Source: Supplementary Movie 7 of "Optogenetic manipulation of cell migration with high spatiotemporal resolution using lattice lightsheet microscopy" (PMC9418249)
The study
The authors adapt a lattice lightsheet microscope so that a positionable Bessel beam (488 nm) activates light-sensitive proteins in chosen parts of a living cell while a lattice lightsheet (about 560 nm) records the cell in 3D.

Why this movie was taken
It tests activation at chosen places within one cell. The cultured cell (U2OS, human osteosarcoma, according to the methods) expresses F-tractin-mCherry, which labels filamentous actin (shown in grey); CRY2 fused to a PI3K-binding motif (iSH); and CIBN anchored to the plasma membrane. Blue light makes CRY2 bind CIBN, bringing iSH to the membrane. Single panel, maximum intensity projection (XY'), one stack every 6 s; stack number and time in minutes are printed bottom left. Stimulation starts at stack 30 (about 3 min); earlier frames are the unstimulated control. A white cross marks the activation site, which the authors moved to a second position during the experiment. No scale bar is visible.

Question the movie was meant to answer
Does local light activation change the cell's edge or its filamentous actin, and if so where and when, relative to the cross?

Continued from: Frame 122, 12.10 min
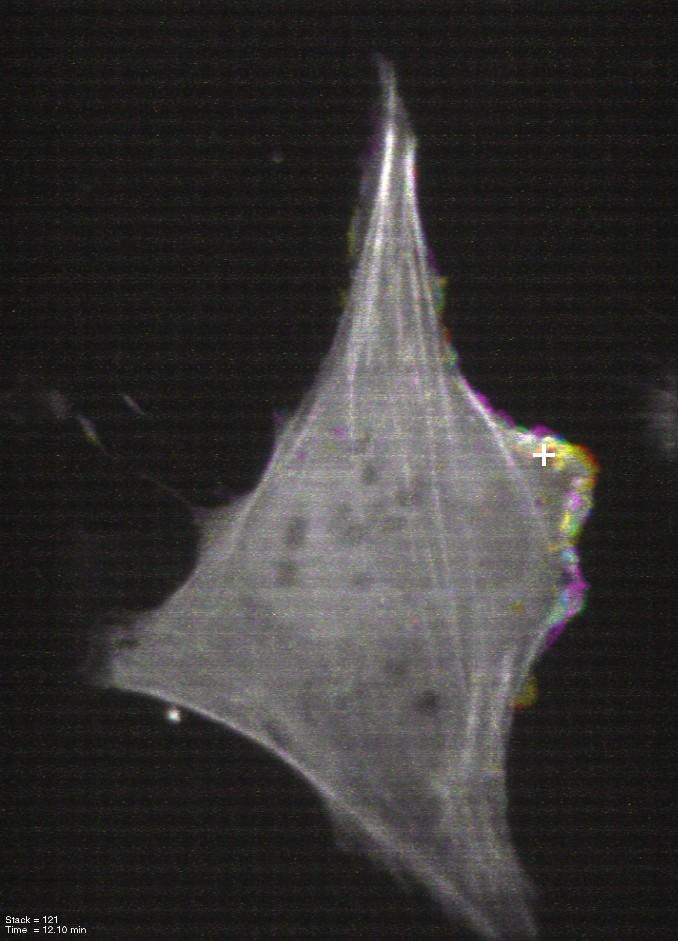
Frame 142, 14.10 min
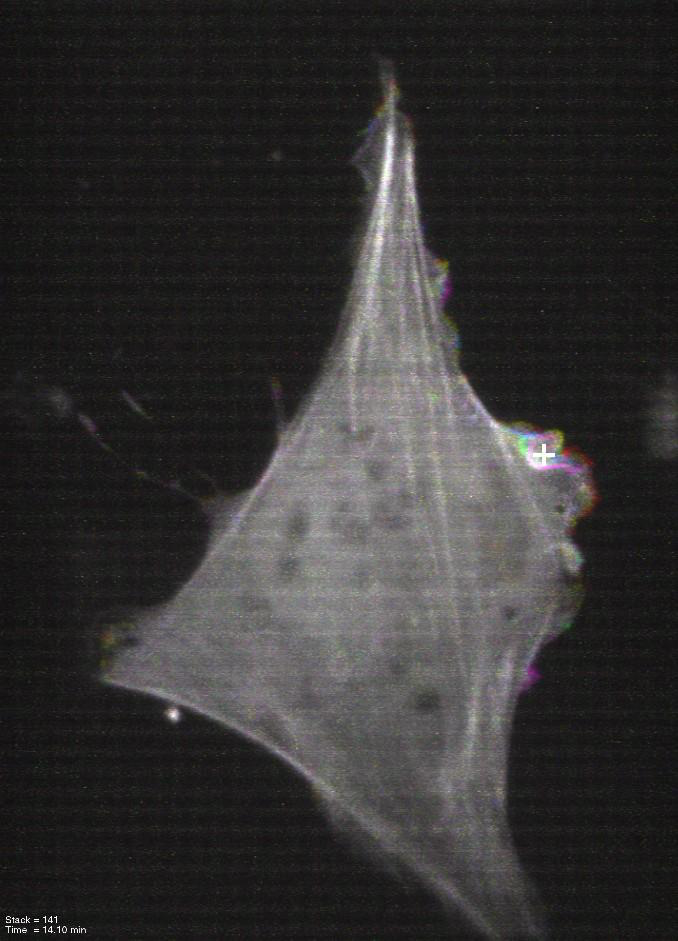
The cell folds its illuminated edge into a compact, curved ruffle that has already dispersed by 14.10 min. Its corner beyond the second cross first sharpens to a point at about 12.3 to 12.5 while the rim toward the arm bulges; both have drawn back by 12.8. From about 13.5, F-tractin condenses into a bright curl at the cross, strongest between 13.6 and 13.9, and largely gone by 14.0; it lingers here only in the overlay. As it fades, a thin rounded lobe starts spreading on the side toward the first site. Continuing PI3K-Rac-driven Arp2/3 assembly probably feeds both structures. In other cells, PIP3 also helps organise the cups that close into macropinosomes (PMC4179697); the curl and the new dark spots near this edge could fit that, but no uptake is shown.

The first site still protrudes from about 12.5, is brightest and extends farthest at about 13.0, then thins to a faint fringe. Slow CRY2 release or lateral spread could sustain it, but so could spontaneous ruffling: fringes also emerge on the arm's same-side flank and near its tip, far from the cross. The main stress fibres persist, so remodelling remains peripheral, strongest at the cross.

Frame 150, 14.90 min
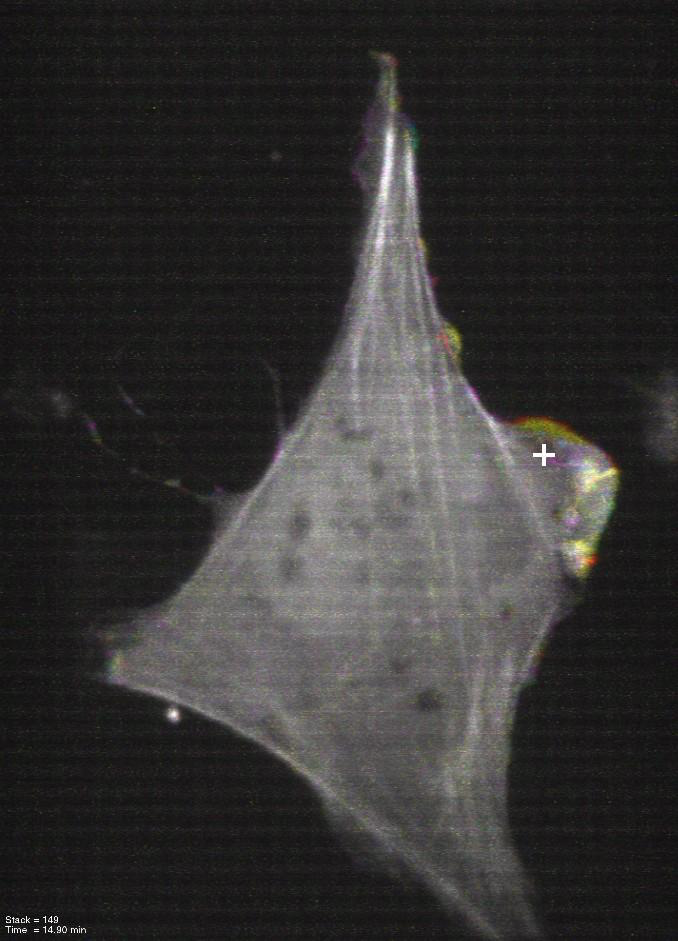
The cell spreads a fresh, broad sheet around the second cross, the widest of the recording. With the F-tractin curl already dispersed, the edge beyond the cross and toward the first site advances steadily from about 14.1 min. The rim toward the arm stays dented, with a small bright spot until about 14.3, and follows only between 14.6 and 14.8, turning the dent into a smooth, convex edge. This sequence fits actin released from a collapsed ruffle feeding new Arp2/3 assembly under continuing PI3K-Rac drive, though none of these steps is labelled.

F-tractin is now densest at the sheet's outer corner and at the corner toward the first site, probably folds forming away from the cross. The curl leaves no obvious vacuole behind, so my suggestion of a macropinocytic cup gains no support, although one tiny ring-like spot persists inside the sheet.

Nearer the first site, the small bright lobe merges into the sheet's near corner, while the fringe beside it and the bump on the concave flank recede. One arm bump collapses at about 14.3 as a smaller one flickers closer to the cell body, so some ruffling remains outside the light. The main stress fibres persist.

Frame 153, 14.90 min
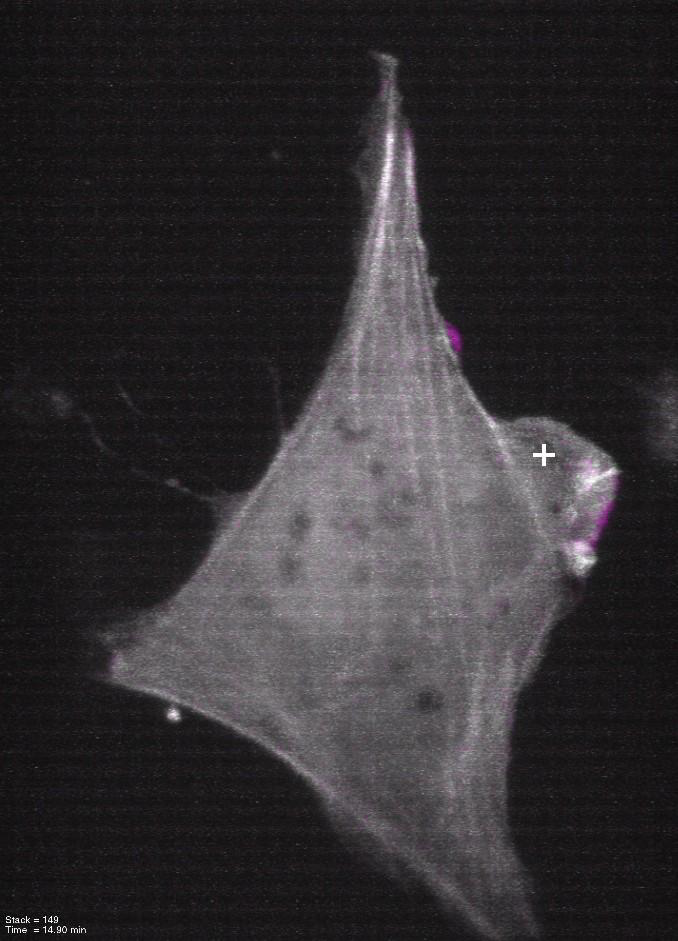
The cell cannot be credited with new behaviour here: the printed clock stays at stack 149, and the image changes only because older stacks drop out of the overlay. This sorts the last events by age. The convex rim toward the arm beside the second cross remains, so its late advance was real, and F-tractin stays densest in the sheet's outer fold and near corner. The strip of sheet between these two and the bump on the arm survive only as an older trace, so both were retracting, not growing.

Overall, the largest protrusions formed beside each cross, and the main one followed the light when it moved, as expected if local PI3K drives Rac and Arp2/3, although the second flank had been advancing beforehand. The cell answered with cycling ruffles rather than steady advance, while its main stress fibres persisted. Pre-stimulus movement, missing time at both cross positions and ruffling far from the light make the exact onset and confinement uncertain.

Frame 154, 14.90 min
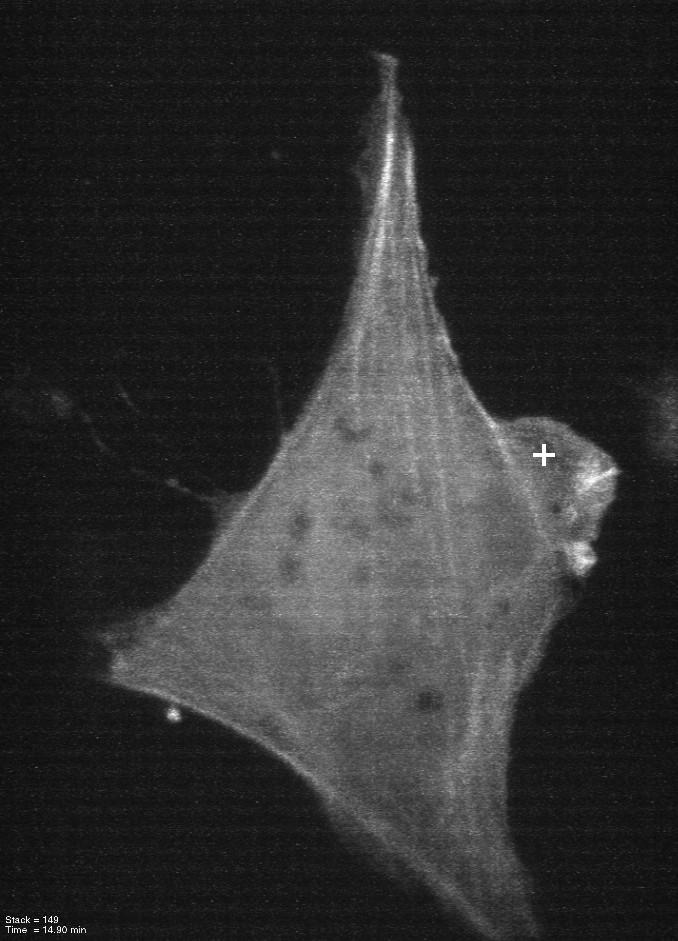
The cell has pulled in two of its newest protrusions by the last recorded stack, which is now shown alone. It lacks both the bump on the arm's flank and the outermost strip of sheet between the bright outer fold and the first site. Both were present at 14.80 min, so they were lost within the final six seconds or so. The arm bump had reappeared only one stack earlier, like the brief ones before it; such speed suits a thin edge folding up or collapsing better than slow disassembly of a stable sheet, though the projection cannot show height.

The sheet around the second cross keeps its convex rim toward the arm. F-tractin stays dense in the sharp outer fold, probably a ruffle seen edge-on, and in the compact lobe at the near corner, which a notch now sets apart from the sheet. Retraction between these actin-rich points fits uneven adhesion or local loss of Rac-driven assembly, neither labelled. So even beside sustained light, the cell advances some stretches of edge while losing others, and the stress fibres remain in place.

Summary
The cell starts as a tensed body held at a few corners, with F-tractin-labelled bundles running through it. In the dark (0 to about 3 min) its side corner draws in and the process toward the neighbour stretches into a thread, but no broad sheet forms there. Light should dock CRY2-iSH on CIBN and recruit PI3K; PIP3 then probably activates Rac and Arp2/3, though none of these is labelled.

At 3.00 min an actin-rich sheet stands beside the first cross, then alternates between spreading, ruffling and withdrawal until about 8.9 min, while the flank on the thread's arm side advances. At 9.00 the cross has moved to that flank, where a larger sheet appears; fringes around the first site are lost across the same step, but that site keeps ruffling. The new sheet folds repeatedly, most densely at 10.7 to 11.4 and as a curl at 13.5 to 13.9 min, rebuilding after each, and reaches its widest by about 14.8. The main bundles persist, so remodelling is largely peripheral.

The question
Partly. The edge and its filamentous actin change most beside each cross: compare 2.90 with 3.00 min for the first site, and 8.90 with 9.00 to 14.90 for the second. That the largest protrusion follows the light is the strongest evidence for local control, although the second flank had been gaining ground for several minutes before it was lit.

Onset is not resolved. Both sheets appear whole between consecutive stacks, and in those same steps the cell's outline changes nearly five times more than usual and the unlit neighbour's edge jumps too, so time is almost certainly missing there. In another cell of the same study using the CRY2-iSH module, the lit band widened gradually over one to two minutes. Confinement is incomplete: outward edge movement on the arm's same-side flank was about 2.5 to 3 times greater after light began than before, whereas the opposite shoulder showed no such rise. One cell without a light-only control cannot prove that PI3K recruitment is the cause.

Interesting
The protrusion cycles under a fixed cross. Folding and rebuilding recur irregularly, often one to two minutes apart, without a clear period. Delayed inhibition of Rac or weak adhesion could cause this. I am confident of the cycling, not the mechanism. Imaging PIP3 and Rac sensors, and comparing surfaces of different adhesiveness, would test it.

The first site keeps re-forming small lobes for about four minutes after losing its light. In other cells carrying a similar switch, PIP3 needed about ten minutes to recover after a light pulse (PMC3737352), so residual signal is plausible, but spontaneous ruffling is not excluded. Imaging CRY2-iSH at the membrane during and after light would tell them apart.

The shoulder opposite the light withdraws between 4.80 and 14.10 min, leaving thin strands, probably retraction fibres. The lit front may polarise the cell through tension or Rho-driven contraction. The withdrawal is clear, but its link to light is a guess. Lighting that side instead, inhibiting myosin and running a CRY2-without-iSH control would test it.

A straight actin bundle remains along the second sheet's base, near where the edge lay earlier. It may anchor or limit the sheet, keeping branched and contractile networks apart. The bundle's persistence is fairly certain, its role speculative. Laser-cutting it during stimulation, with myosin and adhesions labelled, would show whether the sheet then collapses or invades the body.

